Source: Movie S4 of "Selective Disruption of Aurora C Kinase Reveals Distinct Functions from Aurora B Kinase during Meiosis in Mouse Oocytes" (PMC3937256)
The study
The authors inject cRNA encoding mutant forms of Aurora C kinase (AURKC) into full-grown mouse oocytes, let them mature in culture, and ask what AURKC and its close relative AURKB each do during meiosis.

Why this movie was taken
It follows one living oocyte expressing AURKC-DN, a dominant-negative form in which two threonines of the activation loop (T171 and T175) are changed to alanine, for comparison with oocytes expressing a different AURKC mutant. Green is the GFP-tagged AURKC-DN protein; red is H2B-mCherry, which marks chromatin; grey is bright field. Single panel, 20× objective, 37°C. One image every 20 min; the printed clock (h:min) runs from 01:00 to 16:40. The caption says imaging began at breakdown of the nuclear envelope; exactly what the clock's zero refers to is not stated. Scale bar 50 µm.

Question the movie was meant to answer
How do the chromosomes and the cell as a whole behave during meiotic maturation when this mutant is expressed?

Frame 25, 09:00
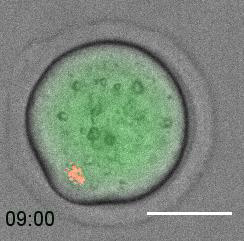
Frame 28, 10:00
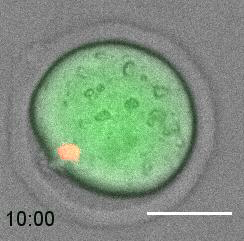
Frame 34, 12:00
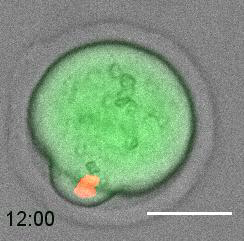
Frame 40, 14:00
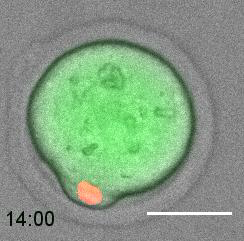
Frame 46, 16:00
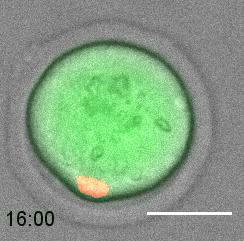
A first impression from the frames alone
Chromatin partly splits into two lobes across the bud border, then becomes one mass again. Seen: the H2B-mCherry mass straddles the margin at 11:00, is two-lobed at 12:00, and at 12:20 is a thick mass in the bud and a thin bar on the egg side, joined along one side. By 13:20 there is one compact mass. Known: in a normal anaphase I the sets move well apart and stay apart, and AURKB helps organise the central spindle in other cells. Inference: anaphase may begin but the sets may not be held apart, so both collapse into one shared array and the egg keeps a doubled chromosome content. Unseparated bivalents caught in the furrow, or lagging chromosomes, would look alike. The unequal thickness of the two lobes favours neither reading.

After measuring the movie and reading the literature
Egg chromosomes briefly part, then merge again
In one mouse egg carrying a blocking form of Aurora C, the chromosome mass shows two unequal, still-joined lobes for about an hour (clearly in one frame) as the polar body bud fails, then becomes one mass again; this fits the failed division the paper already describes, but does not prove that two chromosome sets were pulled apart.

What cannot be tested comes first: there is one AURKC-DN cell, no z-stack, and no kinetochore, microtubule or separase marker. The claim that the lobes are two chromosome sets is therefore inference.

A mouse oocyte finishing meiosis I should pull its paired chromosomes into two sets and pinch one off in a polar body. In this oocyte, expressing a mutant that blocks both Aurora B and Aurora C, a bud forms, all visible chromatin lies over it at 10:40, and the bud is then lost.

The reported event is real in this 1 of 1 cell. The mass crosses the bud border at 11:00-11:20, gains a dimmer egg-side lobe at 11:40-12:00, and at 12:20 shows a thick bud-side lobe and a thin egg-side bar joined at one side. The cleft is about 7 um long and 2.7 um wide, the lobe centres about 7.5 um apart, and the smaller lobe about a quarter of the area or less. By 13:20 there is one compact mass, which persists. It is one clear frame in saturated images with a hard red floor.

Does the shape mean anaphase? Not by itself. Undivided masses in the control and Movie S2 score as high on the same notch index, and this mass reoriented freely before the cleft appeared, as a tilting clump might. In favour, the cleft lies within about 10 degrees of the earlier plate axis. The one dividing AURKC-LA oocyte shows real separation: two masses 24 px apart, then 56-61 px, or about 14 and 33-36 um at the same scale, which stay apart. The DN lobes never reach that and never become disjoint.

The paper supplies context. AURKC-DN oocytes contain univalents, taken by the authors as homologue separation; most extrude and then retract polar bodies; an example ends with one spindle. Stills of this same oocyte are labelled Ana I/Telo I and Late Telo I. I favour a partial anaphase I in a failing bud (about 55%). The univalents speak against wholly intact bivalents at 16 h but do not time their separation. A deforming clump with stretched or lagging chromosomes stays live (about 28%). That a weak central spindle lets sets rejoin is untested.

The outcome was known, and two likely relevant papers could not be read. What is left is a detail: a brief, unequal, hinged cleft. Even its appearance after the whole mass entered the bud is uncertain, since a dim egg-side set could have been hidden. Interest is low. Confocal stacks every few minutes with a kinetochore marker would decide.

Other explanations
(1) One unsplit clump deforming, tilting or being pushed back by the closing furrow, with a few stretched or lagging chromosomes forming the bar (about 28%). For: unequal joined lobes, free reorientation of the mass, single 20x view, misaligned chromosomes normal in DN (Fig 6B), notch index 0.41-0.58 in undivided masses of S1 and S2. Against: within this movie the deep notch appears only while the mass spans the bud border. Untested: 3D shape. 
(2) Homologues had already come apart earlier (a 2015 review by the group behind the original DN study speaks of premature chromosome segregation), and the lobes are an arbitrary grouping of univalents (about 14%). For: univalents in DN. Against: those eggs were fixed at 16 h, so they do not time the separation. 
(3) Display floor, focus or compression artefact (about 3%). For: a hard red floor hides dim chromatin, so the cleft may look emptier than it is. Against: graded change over frames 33-36.

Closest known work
Nearest, opened: PMC3937256 (source): same cell, polar body retraction, univalents, homologue separation inferred. Left as new: only the transient, hinged, unequal cleft in 1 cell. PMC4534787 (opened), review covering the original study: kinase-dead Aurora-C T171A/T175A gives misalignment, premature chromosome segregation, MI cytokinesis failure and polyploid oocytes; same mutant and outcome, no rejoining lobes in the passages read. PMC4542505 (opened), review: AURKC-DN oocytes retract polar bodies and lose checkpoint function. PMC10979585 (opened): oocytes lacking KIFC3 form telophase I spindles with no midzone; similar proposed mechanism, different protein. PMC3878103 (opened): MKlp2 inhibition blocks polar body extrusion, with arrest at metaphase I or telophase I; no rejoining in the passages read. PMC5268449 (opened): Kif4 knockdown gives large polar bodies, not failure. PMC11461192 (opened): AURKC alone can drive cytokinesis. Not readable: PMC2995614 (Sharif 2010, CPC in mouse oocyte cytokinesis); Yang 2010 was not found by search. Either may already show this.

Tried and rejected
Width-profile valley score: poor discrimination (0.23-0.39 in other frames against 0.50 at frame 35). Mask erosion never split the lobes. Higher thresholds fragment compact late masses too. Notch index: separates frame 35 within this movie but not anaphase from undivided masses across movies; first script failed. Circle test for 'in the bud': rejected, since the bud lies mostly inside the extrapolated egg outline. Search for a hidden dim second set in frames 29-30: none seen, but uninformative, because the same measure also finds nothing in early frames where chromatin must be present. Doubled-content test from total red: rejected, because red is saturated and its apparent area grows with time.

